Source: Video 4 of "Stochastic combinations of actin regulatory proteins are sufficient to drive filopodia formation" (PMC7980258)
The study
The authors film filopodia in living Drosophila embryos, in several tissues, and in a cell-free system made from frog egg extract. They measure where actin regulators sit in filopodia and how this relates to filopodium length and movement.

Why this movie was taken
It is one of a set imaging two actin regulators, Ena and Scar/WAVE, in three embryonic tissues. This one shows tracheal cells extending in an untreated stage 15 embryo. Cyan is Scar/WAVE tagged with mNeonGreen at its own gene, so surrounding tissue can also be cyan. Magenta is a Cherry membrane marker driven in tracheal cells by btl-Gal4 (the caption says CAAX-Cherry; the main text says CD8-mCherry). Single panel; maximum-intensity projection of confocal z-stacks, one every 15 s, 60 frames (about 15 min if every frame is one time point). No clock is printed. Scale bar 10 µm.

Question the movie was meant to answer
Where is Scar/WAVE signal relative to the filopodia of tracheal cells, particularly their tips, and how does it behave over time as the filopodia move?

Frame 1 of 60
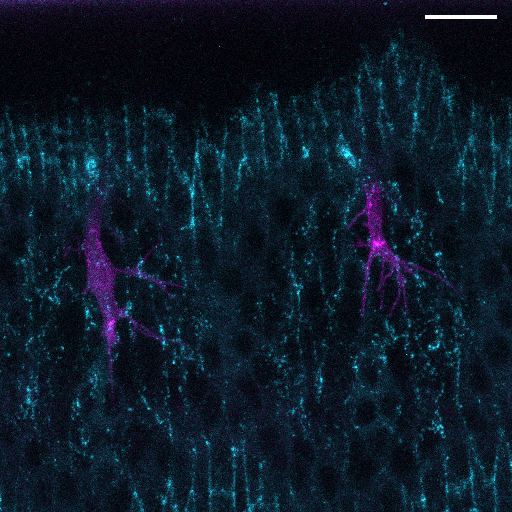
Two tracheal branches are exploring the tissue of a stage 15 embryo, each led by a cell that sends out filopodia, thin protrusions built on parallel actin bundles. In other work, tracheal tip cells respond to the FGF ligand Branchless through the receptor Breathless, and their filopodia help guide migration and branch contact. Scar/WAVE activates Arp2/3, which nucleates branched actin. It could therefore supply a network from which filopodia arise, or travel at their tips and influence extension. The movie tests this by following tagged Scar/WAVE against the tracheal membrane marker.

Both cells are already protruding. One has a long, thick body with a tapering leading process and two forked side arms; the other ends in a fan of slender filopodia, many about 10 µm long. Scar/WAVE is strong where one side arm forks and near the base of the other, with further puncta along the arms and close to some ends. No consistent tip cap is evident. The fork signal would fit local branched-actin assembly, but one frame cannot show activity. Neighbouring cells also carry Scar/WAVE, in puncta and along probable cell borders, and the projection can lay these over a filopodium. Signal that moves with a tip would be stronger evidence that it belongs to the tracheal cell.

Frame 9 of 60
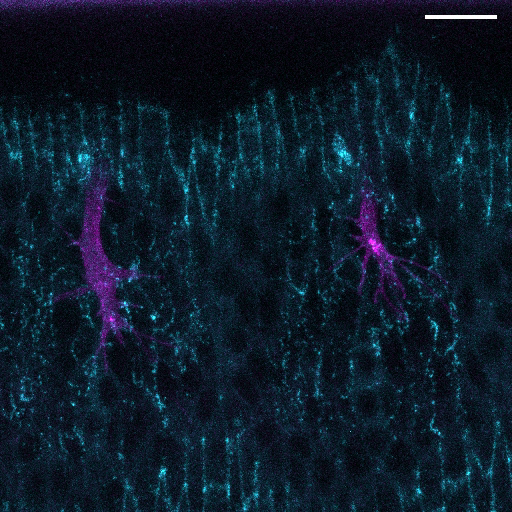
Both tracheal cells remodel their filopodia within about 2 min while their bodies keep roughly the same position, so this is mainly probing rather than net advance. In the long-bodied cell, the upper side arm loses its second prong and shortens, and the straight leading process also draws back. Scar/WAVE stays concentrated on the shrinking arm, even after that prong has gone. This persistence supports the signal being in the tracheal cell, but shows that local enrichment does not ensure extension.

On the opposite flank, the same cell pushes out a short protrusion rich in Scar/WAVE, which lengthens from about 2 to 5 µm within a minute. The dots reach its advancing end while it is short, and a weaker signal stays near the tip as it thins. Probably, Arp2/3-driven branched actin helps start the protrusion and bundled actin then carries it outward, with some Scar/WAVE going along; actin itself is unlabelled. The lower arm gives way to a spray of fine filopodia with Scar/WAVE mostly near their base. The other cell also grows a flank filopodium, and most tips in its fan still lack a steady Scar/WAVE cap.

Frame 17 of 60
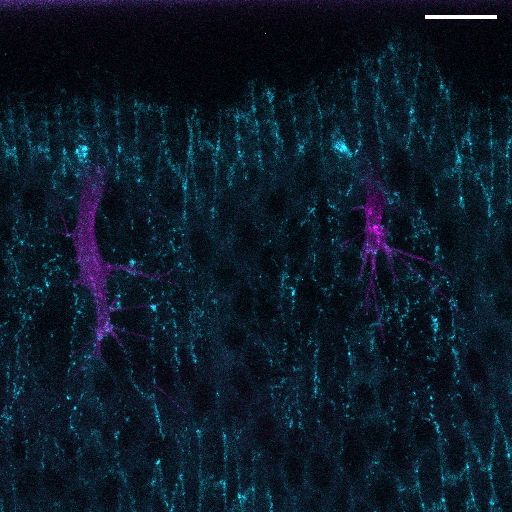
The long-bodied cell keeps replacing filopodia over these 2 min while its trunk barely advances. Its earlier flank filopodium collapses to a stub within about a minute and then disappears, whereas the upper side arm reverses its retraction, re-forks and extends. Scar/WAVE stays part-way along that arm as thin branches grow beyond it, which fits branched-actin assembly in the arm feeding filopodia that elongate by another route, probably formin- or Ena-driven.

Lower down, a stubby protrusion dotted with Scar/WAVE becomes a straight filopodium ending on a bright punctum. This looks like a tip cap, but a similar punctum was already there before the filopodium arrived and hardly moves afterwards. It therefore probably belongs to a neighbouring cell, perhaps at a contact site, rather than being carried outward. Scar/WAVE also gathers at the base of the distal spray. The other cell withdraws a flank filopodium and lengthens a forward one, again with no consistent tip enrichment.

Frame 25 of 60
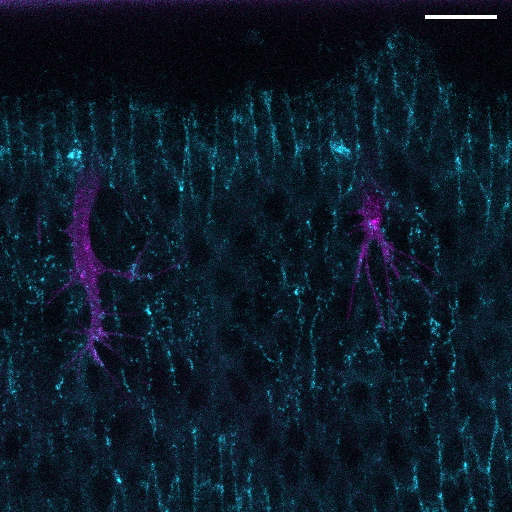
Scar/WAVE now marks places where filopodia emerge, and one filopodium carries it forward at its tip. On the long-bodied cell's upper arm, the patch that sat part-way along in the last frame becomes a fork within about a minute: a new filopodium grows out from it while the original branch remains. Because the signal was there first and stays at the root, this strengthens the idea that local branched actin, probably made through Arp2/3, seeds filopodia. The opposite flank repeats the pattern, as a ragged, Scar/WAVE-dotted edge gives rise to a thin filopodium. At its distal end the cell splays two long filopodia.

In the fan-shaped cell, one forward filopodium grows from about 6 to 11 µm. A Scar/WAVE punctum sits on its tip and advances with it for about 1 min, fading as growth continues. Moving with the tip makes it likely to belong to the tracheal cell, so Scar/WAVE can probably join an elongating tip for a while. The neighbouring central filopodium lengthens and then shortens without a matching cap.

The bright punctum at the end of the long-bodied cell's straight filopodium stays put as that filopodium becomes shorter and fainter, supporting its assignment to a neighbouring cell.

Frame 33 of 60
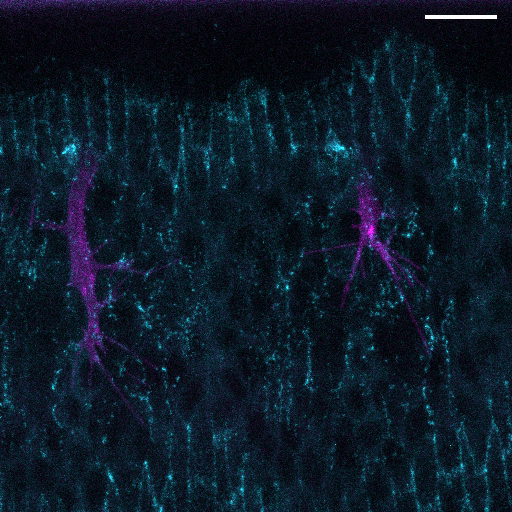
The fan-shaped cell changes its direction of probing: one forward filopodium grows rapidly, roughly from 12 to 17 µm over about 75 s, while an inner neighbour shrinks to a stub and the long one on the other side extends and then shortens. A flank spike also shoots out to about 8 µm, mostly in the last 30 s. Neither carries a persistent Scar/WAVE cap. The longest tip does reach bright signal, but that patch was already there, so it probably belongs to surrounding cells. Scar/WAVE puncta instead gather along the shared stalk from which several filopodia diverge, consistent with branched actin maintaining the base while another assembly mechanism, perhaps formin or Ena, drives elongation.

In the long-bodied cell, the flank stub regrows within about a minute and meets a separate membrane-labelled process, probably from another tracheal cell. That process draws back about 2 µm around then, and the two ends stay within about 1-2 µm of each other. They may be touching, though projection could merely overlay them. Scar/WAVE persists on the upper arm although its upward prong is gone, so enrichment does not guarantee that a branch survives. A dotted protrusion appears just below it.

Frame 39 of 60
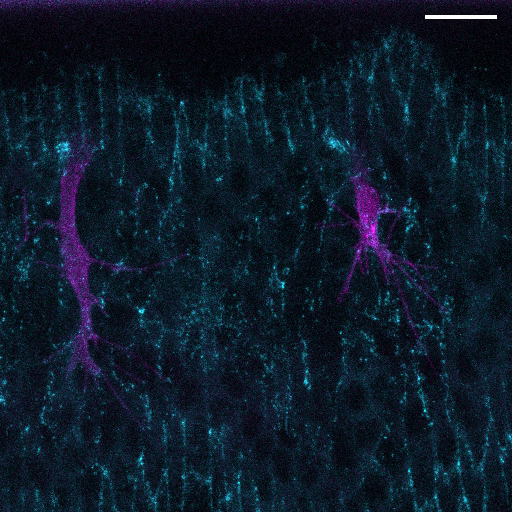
The long-bodied cell turns its upper arm from a branching site into a single smooth filopodium. The arm first swells around its Scar/WAVE patch, then over about a minute thins and straightens while the patch weakens without vanishing. Its far end stays extended, even slightly longer, without a lasting tip cap. Probably, branched actin is partly dismantled or bundled. The spike above the arm lengthens and then vanishes, and the one below briefly becomes a straight filopodium before collapsing to a stub still dotted with Scar/WAVE. On the opposite flank, a filopodium again comes up to the end of the separate membrane-labelled process.

In the fan-shaped cell, the long side filopodium, by now over 10 µm, is gone within about 15 s. That is fast for simple retraction; it may have swung onto the forward group, where a filopodium of similar length appears at the same moment. On the other flank, two thin protrusions, one from the body and one from the forward stalk, converge on a Scar/WAVE-rich patch. The patch was there well before either arrived, so it probably belongs to a neighbouring cell and may be something the filopodia reach rather than what made them. Some Scar/WAVE also lies at the base of the body's own protrusion.

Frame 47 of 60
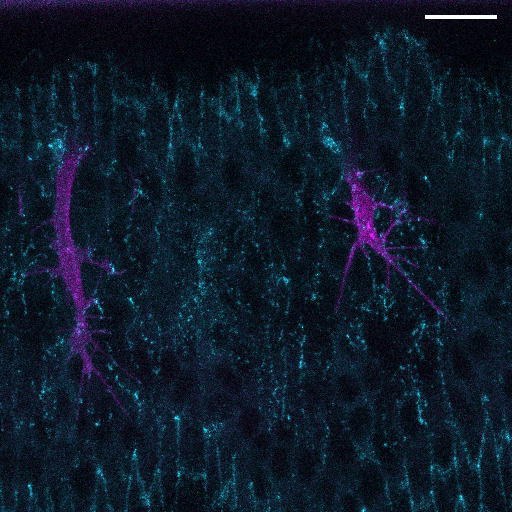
The fan-shaped cell consolidates its forward probing. Its longest filopodium draws back over the first 30 to 45 s, and several outer ones come together into one straight process about 14 µm long. On its other forward side, several filopodia are replaced by a single one of about 10 µm. The filopodia may zip together or some may simply retract; projection cannot separate these. Scar/WAVE dots some shafts and bases without steadily capping the tips. On the far flank, the two protrusions that met at the Scar/WAVE-rich patch now close a loop with the cell body, and thin filopodia extend beyond it. Because the patch predates them, this site could be a contact with a neighbouring cell as easily as a place of branched-actin assembly.

The long-bodied cell's smooth upper filopodium retracts by about 9 µm over nearly 2 min to a forked stub, where Scar/WAVE brightens again. The extended state was therefore brief, and the regained signal could reflect renewed branching or the arm's material gathering as it shortens. On the opposite flank, its filopodium grows past the end of the separate labelled process and then withdraws, so any contact was short. Short spikes also sprout along its distal stalk, near Scar/WAVE puncta.

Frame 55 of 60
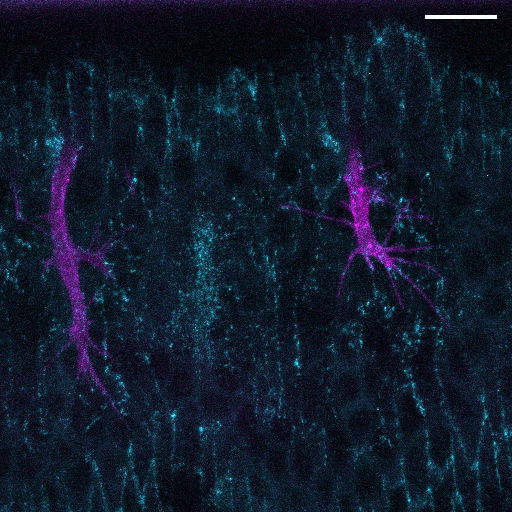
The fan-shaped cell redirects some probing to the flank facing the other branch. A spike there lengthens obliquely from about 4 to nearly 10 µm over about 90 s. It then changes angle sharply between consecutive frames, so the cell more likely swung it round than built a new process of that length in 15 s. It carries little Scar/WAVE along its shaft and crosses signal that outlines neighbouring cells, so the puncta at its end in the latest frame cannot be called a travelling cap. Forward, one filopodium regrows while the long one nearest the other branch shortens.

The long-bodied cell rebuilds its upper arm from the forked, Scar/WAVE-rich stub into a broad base with several branches, the longest thin and without a steady tip cap. This favours renewed branched-actin assembly over simple gathering of retracted material. On the other flank, a new filopodium reaches the end of the separate membrane-labelled process again and stays there for about 1.5 min, the longest meeting so far. A Scar/WAVE punctum marks the place, possibly at a contact, though it was already at the end of that process before the filopodium came. Most short distal spikes disappear, even though Scar/WAVE had lain nearby.

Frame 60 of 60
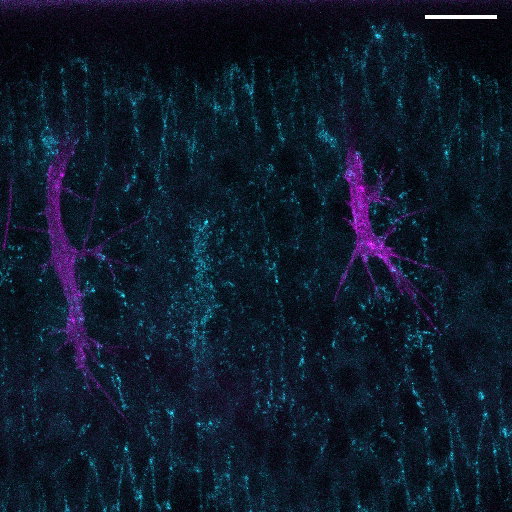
The long-bodied cell converts the broad base of its upper arm into three slender filopodia within 75 s. An upward stub lengthens from about 3 to 9 µm, mostly in the first 45 s, an oblique branch extends slightly, and a lower one grows outward. Scar/WAVE stays at the lower branch point, fitting branched actin at the root. The upward and oblique filopodia, however, each end in a Scar/WAVE punctum over the last 30 s, in places with little signal at other times. The upward tip was still creeping outward, whereas the oblique tip had nearly stopped, so tip signal accompanies both states. It is probably tracheal, though a touching neighbour could supply it. On the other flank, the separate labelled process grows about 4 µm past its meeting point with the flank filopodium and the punctum there fades, so a stable contact is not supported.

The fan-shaped cell withdraws its roughly 10 µm flank filopodium to a stub in about a minute, with little tip signal. Two forward filopodia now run nearly parallel. Across the movie, Scar/WAVE persists longest at one branching arm and appears at a minority of tips for about a minute or less; enrichment guarantees neither growth nor survival.

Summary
Tracheal cells explore their surroundings with filopodia that they build, branch, swing and withdraw within tens of seconds to minutes. Over about 15 min, two cells in this embryo did this repeatedly. Most activity was probing, although the thick distal end of the long-bodied cell moved on by roughly 5 µm relative to the drifting tissue. That cell kept returning to one side arm: it re-forked by 4 and 6 min, smoothed into a single filopodium at about 9.5 min, shrank to a Scar/WAVE-rich stub by 11.5 min, then gave rise to three slender filopodia by 14.75 min. The fan-shaped cell extended one filopodium from about 12 to 17 µm in roughly 75 s before 8 min, and grew and lost a flank filopodium of about 10 µm by the end.

Scar/WAVE activates Arp2/3 in other systems, and in cultured Drosophila neurons Arp2/3, the formin DAAM and Ena act together in making filopodia (PMC3065487). Scar/WAVE at roots fits branched actin seeding filopodia; at tips it could also help elongation, since Ena binds the WAVE complex (PMC4165403). Actin was unlabelled, so mechanism is inferred.

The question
The movie answers this partly. Scar/WAVE is found at bases and forks and, for short periods, at a minority of tips. Averaged over about 580 tip observations, tips carried nearly 20% more signal than the same places at other times, bases about 15% more and mid-shafts about 10% more. About one tip in five stood out, so most had no clear cap at a given moment. Some tip signals moved with their filopodium: one advanced about 4 µm and faded over about a minute before frame 25, and two new filopodia ended in puncta in frames 58-60. Such moving runs were more frequent than expected from background, but lasted about 75 s or less. A bright punctum at another tip was stationary and predated it (frames 17-33). The most persistent site was the side arm, where the patch preceded a fork (frames 17-25), weakened as the arm smoothed (frame 39) and brightened at the stub (frame 47). Tip signal occurred on growing, stalled and shrinking filopodia, so it does not by itself predict growth. Neighbouring cells, projection and 15 s sampling leave single cases uncertain.

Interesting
1. One arm site was reused throughout (frames 1-60). It may be a lasting actin-nucleation site that outlives its filopodia. I am fairly sure of the reuse, less of its cause. Labelling Scar/WAVE only in tracheal cells alongside an actin reporter, then inhibiting Arp2/3, would test it.

2. Filopodia repeatedly met particular partners. The long-bodied cell's flank filopodia came up to the end of another labelled process three times (around frames 28-33, 37-42 and 49-56), and two protrusions of the fan-shaped cell converged on a Scar/WAVE-rich patch that was there first (from about frame 38). These could be transient contacts or chance overlap in projection. Confidence in the meetings is good, in true contact moderate. Unprojected stacks with a contact reporter would separate these.

3. A diffuse Scar/WAVE-rich strip, nearly 20 µm long, appears between the branches (faint by frame 38, clear by frame 44, strongest at frame 60). It could be neighbouring cells raising Scar/WAVE or remodelling, or tissue moving into the imaged volume. The appearance is clear, but its origin is uncertain. Deeper stacks with a membrane marker for all cells would test it.

